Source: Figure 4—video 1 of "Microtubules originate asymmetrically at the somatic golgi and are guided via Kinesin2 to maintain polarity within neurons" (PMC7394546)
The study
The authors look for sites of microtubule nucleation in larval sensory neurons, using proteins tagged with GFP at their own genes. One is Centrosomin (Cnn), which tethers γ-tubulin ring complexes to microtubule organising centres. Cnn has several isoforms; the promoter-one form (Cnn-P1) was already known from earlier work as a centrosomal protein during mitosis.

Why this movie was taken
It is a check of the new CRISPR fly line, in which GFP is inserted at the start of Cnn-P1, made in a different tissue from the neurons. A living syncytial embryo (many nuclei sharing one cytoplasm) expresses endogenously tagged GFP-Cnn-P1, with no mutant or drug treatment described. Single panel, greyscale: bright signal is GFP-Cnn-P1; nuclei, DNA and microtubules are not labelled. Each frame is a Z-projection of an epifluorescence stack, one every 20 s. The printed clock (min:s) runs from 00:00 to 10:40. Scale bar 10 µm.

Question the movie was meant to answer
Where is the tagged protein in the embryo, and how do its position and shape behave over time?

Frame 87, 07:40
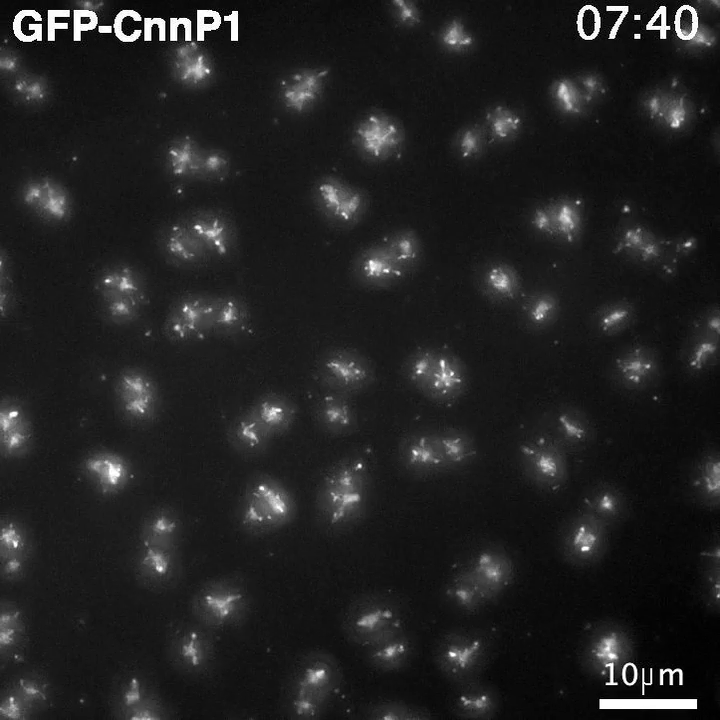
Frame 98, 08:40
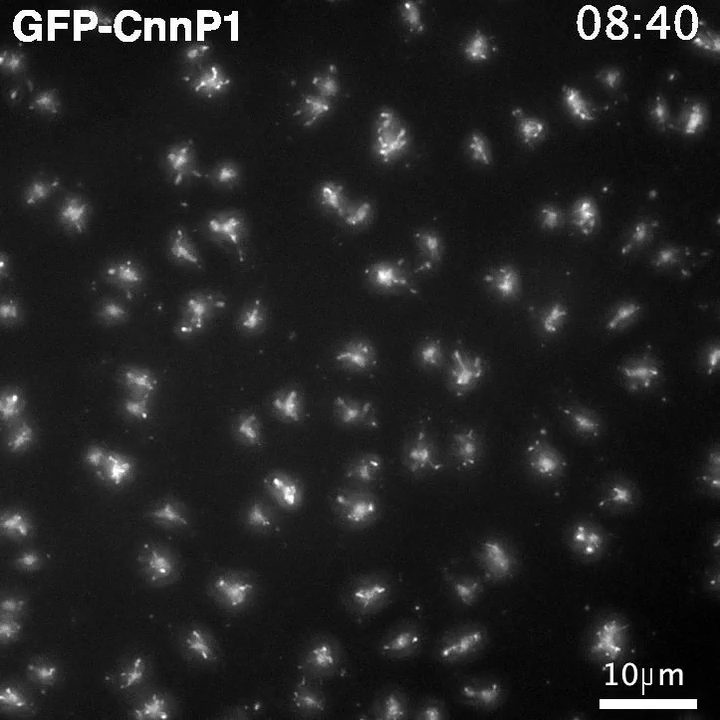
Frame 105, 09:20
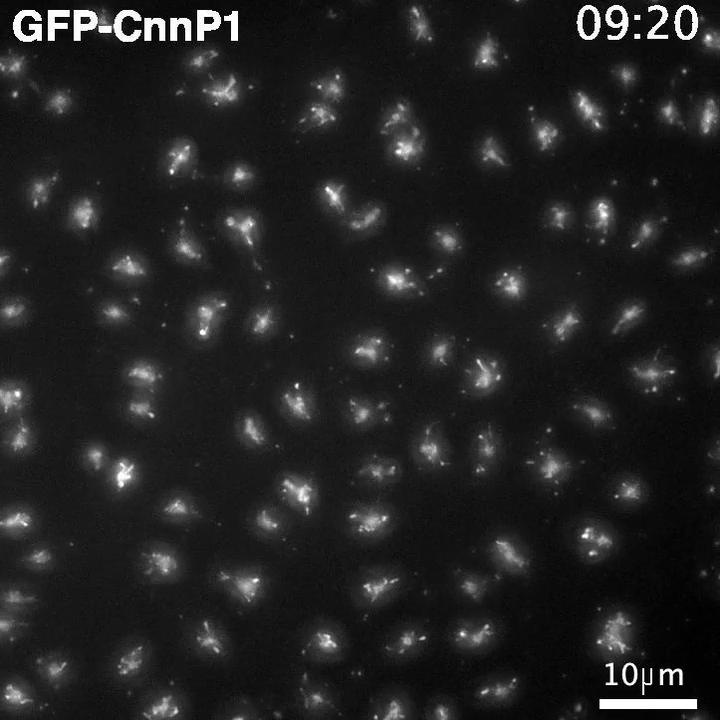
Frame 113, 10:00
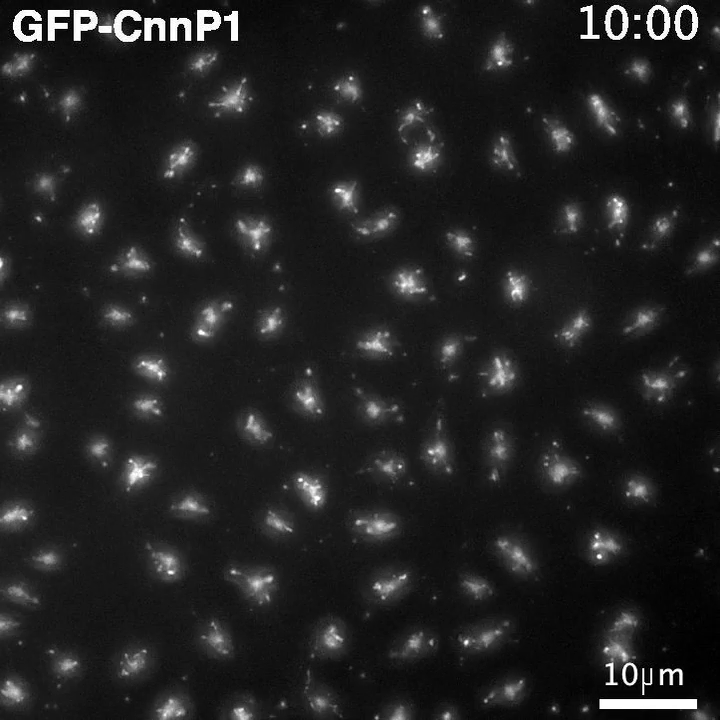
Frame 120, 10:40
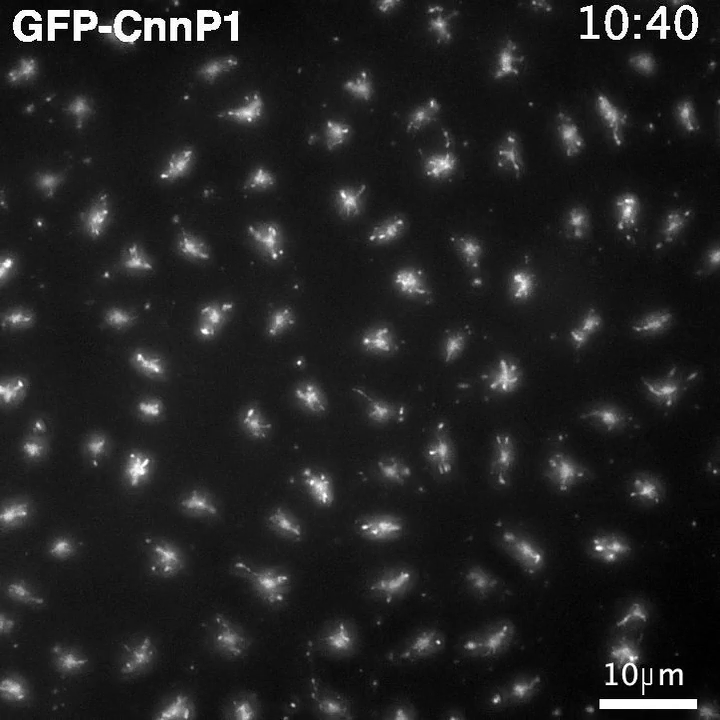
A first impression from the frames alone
A splitting scaffold opens into a ring whose Cnn walls bow outward around a dim centre. Seen: from 08:00 the scaffold develops a dim centre, and by 09:40-10:00 two lumps are joined by two thin beaded strands that arch outward. One strand is lost by 10:40. A cohesive gel under simple tension should neck into a straight central bridge, so two outward-bowed strands suggest that Cnn lies on a curved path. Inference: the strands could follow microtubules arching between two asters, or wrap an unlabelled rounded object such as part of a reforming nucleus, or be the rim of a scaffold that emptied from its centre. The earlier notes treat the ring mainly as a stretched scaffold.

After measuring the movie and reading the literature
A splitting centrosome briefly becomes a hollow ring
In one fly embryo, 1 of about 35 splitting centrosomes emptied in the middle and formed a gapped, beaded ring about 3 micrometres wide, seen in two or three exposures, before it broke; a second began to look similar in the last exposure.

The cause of this ring cannot be tested in this film. It has no microtubule, centriole or nuclear marker, and it is a widefield projection taken every 20 s. What can be tested is whether the ring is there, and it is, in 1 of about 35 splitting centrosomes in one embryo.

At the end of mitosis the compact Cnn scaffold at each pole loosens, throws out flares and divides. In this late-dividing centrosome the middle dims from 91 to 19 grey levels between 8:20 and 10:00, while the share of directions with a clear wall rises from 0.43 to 1.00. At 10:00 the walls fit a circle of radius 1.53 µm within 0.19 µm, but a sharp ridge appears in only 22 of 36 directions. It is a beaded, gapped ring, not two intact strands joining two lumps as first described.

It is rare. A strict scan found only this ring, once. A relaxed scan found it in three successive exposures and a lower-right site in the last one; it also gave two false hits, so half the sites it flagged were wrong. The second site empties too, from 140 to 23 grey levels, but its walls do not close steadily (0.65, 0.42, 0.49, then 0.93). It is a possible second case. Another pair has only a one-sided arch.

On mechanics, the lumps part in steps of 0.21 to 0.62 µm per exposure, and the steps around the wall's break, 0.47 and 0.58, lie inside that range. The freed remnant stays curved. This fits walls under little load, yet fast recoil or sideways pulling would look the same. The first reader's argument from necking is not secure, because a porous or brittle network can tear from within.

My preferred inference, at about 55%, is that leftover scaffold empties and tears internally, with remaining filaments perhaps drawn along astral microtubules. Fly Cnn is known to move outward on microtubules and leave as flares. Against it, most centrosomes in the field separate without a detected ring. Chance projection remains possible. A hidden round body is less likely: the hole starts within the mass and no nuclear shadow shows, although the comparison of darkness inside and outside was mixed.

The source paper reports only separation and typical flares; Figure 4 and its supplement show no embryo. The nearest work I opened, in worm embryos, describes holes opening in the scaffold before it breaks into packets. What is left as new is one fly example with a wide void and a nearly closed rim.

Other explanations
1. Flares lying along microtubules that arch between two asters, without tearing (about 18%, overlaps with the best explanation). For: published flare behaviour. Against: walls emerge from one mass. Untested: no microtubule label.

2. Projection of straight strands or chance line-up of flares (about 15%). For: widefield Z-projection, one clear ring in about 35, walls gapped in 14 of 36 directions at 10:00, and the relaxed scan also gave two false hits. Against: the same ring is detected in three successive exposures and changes smoothly.

3. Scaffold round an unlabelled round body such as a reforming nucleus or droplet (about 11%). For: near-circular, radius grows only 1.44 to 1.75 µm while lumps part by 2 µm. Against: hole starts within the mass; no nuclear shadow seen; at frame 113 the inside is brighter, not darker, than the outside at 10 px (21 against 14), while at frame 117 they are about equal (15, 16) and nearer the wall, at 5 px, the outside is brighter (33 against 19). That test is mixed and blurred by haze.

4. Saturation, compression or repeated frames (about 1%). Against: checks.

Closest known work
Nearest: PMC6684319 (opened, passages). In worm embryos the SPD-5/GIP-1 scaffold opens holes around the centrioles at mitotic exit (rupture), then forms microtubule-associated packets. Same: a PCM scaffold holes and breaks as daughters part. Different: worm, and no single ring with beaded walls between daughters in the passages read. Left as new: one fly example, in Cnn, of a void about 3 µm wide with a nearly closed rim.

PMC3988887 (opened, passages): fly Cnn spreads outward on microtubules and leaves as flares; a dark hollow in 3D-SIM likely holds a centriole, and photoconverted Cnn leaves a hollow. Different: hollow at the middle of one centrosome or in a photoconverted pool.

PMC4175739 (opened, passages): Cnn projections around a hollow presumed to contain the mother centriole. Same difference.

PMC4542290 (opened, passages): outer Cnn flares on microtubules, more without PLP.

PMC5829501 and PMC7147112 (opened, passages): worm PCM deformed and fractured by forces at mitotic exit; both cite Megraw 2002, which I did not open.

PMC11804907 (opened, passages): solid-like Cnn scaffold; flares suppressed by colchicine.

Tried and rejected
Frame repeats, compression and saturation: rejected. Nuclear shadow search: none seen, limited by haze. Inside-versus-outside darkness: mixed, does not support an excluding body. Strict scan: one ring, but it missed frames 109 and 117, so I added the relaxed scan, which finds the ring three times, the second site once and two false hits. Second site measured with the same metric: empties, but not steadily. First scan crashed after one frame; its value is unused. Centriole hollow as direct cause: unlikely, since published hollows lie within one centrosome. Premise that a cohesive gel must neck into one central bridge: not general, since a porous or brittle network can tear internally (inference). My earlier figure of 30-plus splitting centrosomes was uncounted; it is now about 35 by automated count.

